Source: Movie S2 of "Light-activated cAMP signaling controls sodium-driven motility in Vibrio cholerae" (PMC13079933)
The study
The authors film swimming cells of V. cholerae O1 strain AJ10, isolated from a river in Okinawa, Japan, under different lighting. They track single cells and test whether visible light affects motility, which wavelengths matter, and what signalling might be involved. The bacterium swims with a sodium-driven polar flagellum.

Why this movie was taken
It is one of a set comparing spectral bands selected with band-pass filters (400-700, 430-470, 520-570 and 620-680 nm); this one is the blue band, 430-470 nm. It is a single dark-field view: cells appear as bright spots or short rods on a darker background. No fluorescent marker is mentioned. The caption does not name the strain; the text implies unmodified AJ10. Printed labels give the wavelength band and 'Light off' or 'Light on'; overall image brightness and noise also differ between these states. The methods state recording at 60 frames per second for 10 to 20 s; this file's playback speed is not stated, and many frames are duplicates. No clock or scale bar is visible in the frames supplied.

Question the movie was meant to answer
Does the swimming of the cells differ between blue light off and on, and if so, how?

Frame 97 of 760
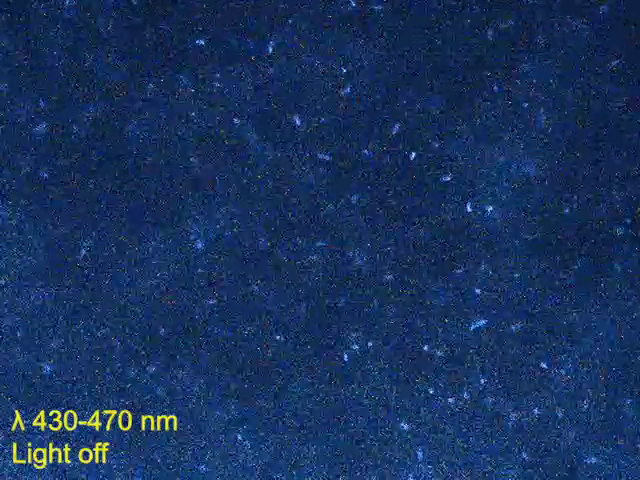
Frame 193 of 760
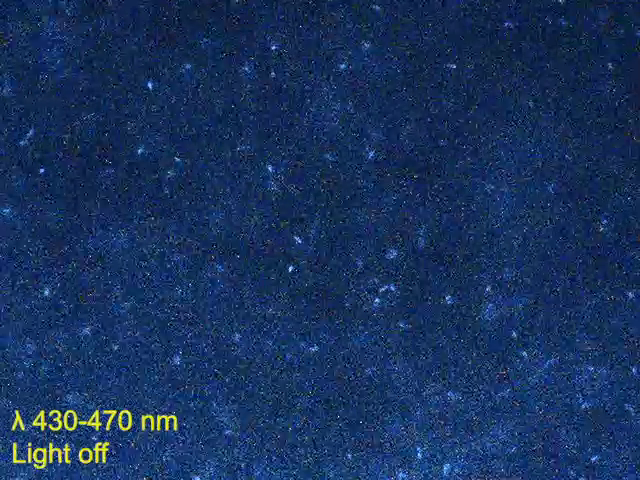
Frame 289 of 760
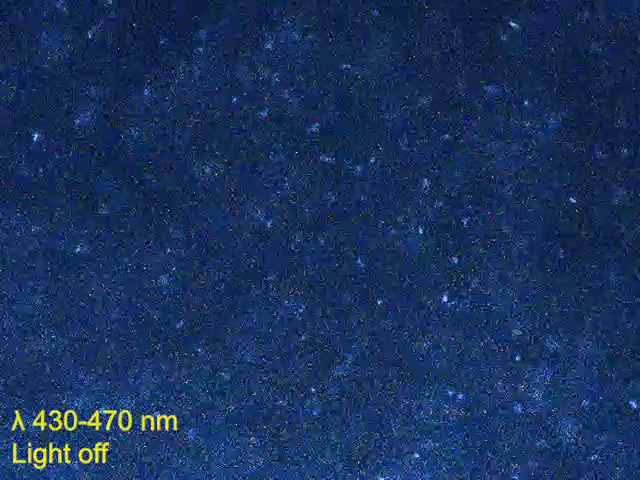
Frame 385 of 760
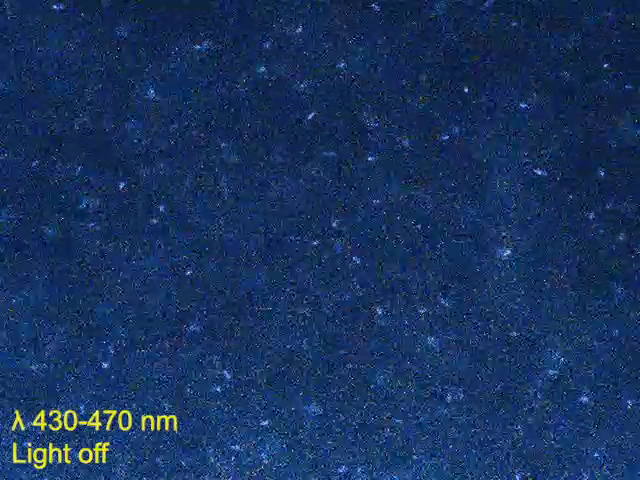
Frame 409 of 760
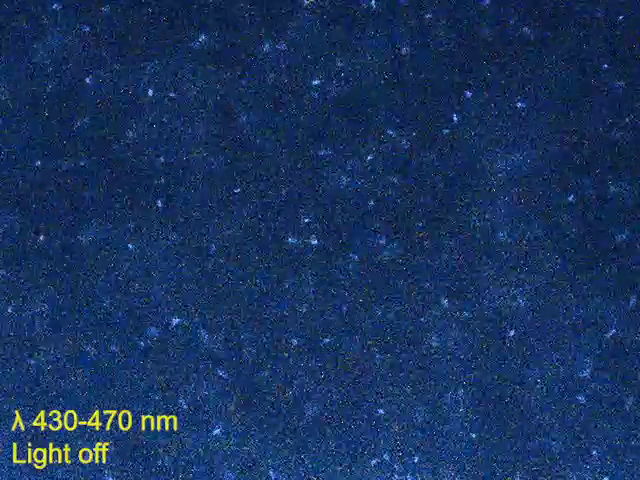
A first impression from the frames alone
Swimmers run about 1.7 times faster under blue light, and the gain does not fade. Seen in the movie: tracked movers covered a median of about three body lengths per 20 frames unlit and about five under blue light. The lit pace holds from roughly frame 459 to the end, on scattered headings, so flow does not explain it. Established knowledge: the polar flagellum is driven by sodium, so speed follows motor torque and the sodium gradient. A chemotactic change in switching alone would not be expected to raise run speed this much and might adapt. Inference: light probably reaches motor output or its energy supply rather than only switching. The 'off' state still contains dim light, so this is a step from weak to strong light, not from true darkness. The background sets up this comparison, so the result answers its question and is not a surprise.

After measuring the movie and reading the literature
Blue light speeds swimmers about 1.3-fold, already reported
In this one film, cholera bacteria that swim go about 1.2 to 1.3 times faster after blue light comes on, less than the 1.7 times first claimed; the paper already plots this, and its green-light control film shows a similar rise.

The movie asks whether Vibrio cholerae swims differently when blue light goes from dim to bright. In this one recording it does, modestly. The median mover covered 1.18 pixels per file frame unlit (405 tracks) and 1.55 lit (294), a ratio of 1.32 [1.16-1.49]; a stricter mover cut gives 1.17. The first reader's 1.7-fold is too large for that lag. Headings are scattered and slow cells hardly drift. Noise-degraded lit frames stay faster, although part of the 20-frame gain is lost.

Persistence is only partly upheld. Lit thirds are 1.53, 1.92 and 1.69 px/frame, with no steady fade, but unlit speed was already rising (1.29 to 1.56), and 3 of 6 lit 50-frame bins lie below the last unlit bin. About 45 frames around the switch are flooded, so onset cannot be seen. The moving fraction did not rise, unlike Fig. 1C.

Of five other movies, two rise: white 1.25-fold and green 1.26-fold. Green should not, according to the paper; its repeat cadence changes between halves, so a timing fault is possible. The cyaA deletion shows no rise, though its cells barely move. Red and S6 cannot be used.

The finding is already in the source. Fig. 1D plots roughly 60 to 78 um/s in blue, the text gives 25-30%, Fig. S2 about 1.3-fold, and Fig. 5 shows high speed through 600 s of light with higher sodium-motive force and block by EIPA. The reader's energy-supply inference agrees with the authors, but the movie does not test it: displacement mixes run speed with reversals, and heat and imaging light were not controlled. The premise that sensing changes only switching is also too strong (PMC8062133, abstract only).

One side lead remains. Long-tracked cells that make no progress jiggled about three times more in blue, 1.9 times in white and 1.06 times in green; place-matched pairs rose in 11 of 11, 11 of 14 and 0 of 5 cases. Against it, pairs can share tracks, green rises under looser measures, immobile S6 cells do not change, and there is one movie per colour. I give it 20%. The nearest opened paper, on Leptospira, has vigorous non-progressing motion in dim light rather than bright. The assigned finding is real, smaller than claimed, and already in print.

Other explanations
Shares overlap and are not exclusive.
1. Detection/exposure bias (main cause about 15%). For: green rises too; S2's 20-frame gain shrinks after noise is added. Against: the 10-frame gain stays, as do white and green at 20 frames. Added noise is not identical to dim compressed footage.
2. Playback clock differs between halves (about 7%). Against in S1 and S2: same repeat period, and swimmers and non-swimmers do not scale together in blue (1.3x and 3.1x). Not excluded in green: cadence changes and non-swimmers give 1.06 [0.76-1.42].
3. Heating (about 5%): untested. Against: large rise in non-swimmer motion in blue and none in green; but green swimmers do rise.
4. Fewer reversals rather than faster runs (about 15% as part cause): not resolved.
5. Upward trend already under way in S2 (about 20% as part cause; unlit thirds 1.29 to 1.56). White shows no such trend.
6. Flow: rejected.

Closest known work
PMC13079933 (source; opened): the same movie and result, 1.3x in blue. Differs only in reporting no green response. Nothing is left as new for the assigned finding.
PMC9043183 (Leptospira kobayashii; opened at passages): light-made cAMP moves cells from almost no net migration, despite vigorous motility, to directional swimming; green and blue act, red does not. Nearest for the side finding: there, vigorous but non-progressing motion is the DIM state; here it would be the lit state.
PMC8478464 (V. cholerae 3D tracking; opened at passages): run-reverse-flick, mean 94 um/s in medium, temporary slowdowns; no light effect in passages read.
Abstract only: PMC6092124 (engineered photokinetic E. coli); PMC8062133 (ligand sensing raises E. coli motor speed, against the premise that sensing alters only switching).

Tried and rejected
Tracking-free image-difference analysis: good in white (about 1.3-1.6x) but unstable in blue and red, and it also gave about 1.2-1.3x in green. Two-population displacement fit: slow core mixed in slow swimmers. Non-swimmers as a clock: failed in blue because they change about 3x. Absolute um/s: not given; file playback rate unknown. Red: too few detections. S6: result depends on linking gate. First sharpness script crashed, rerun as a check. Onset kinetics: flooded frames.

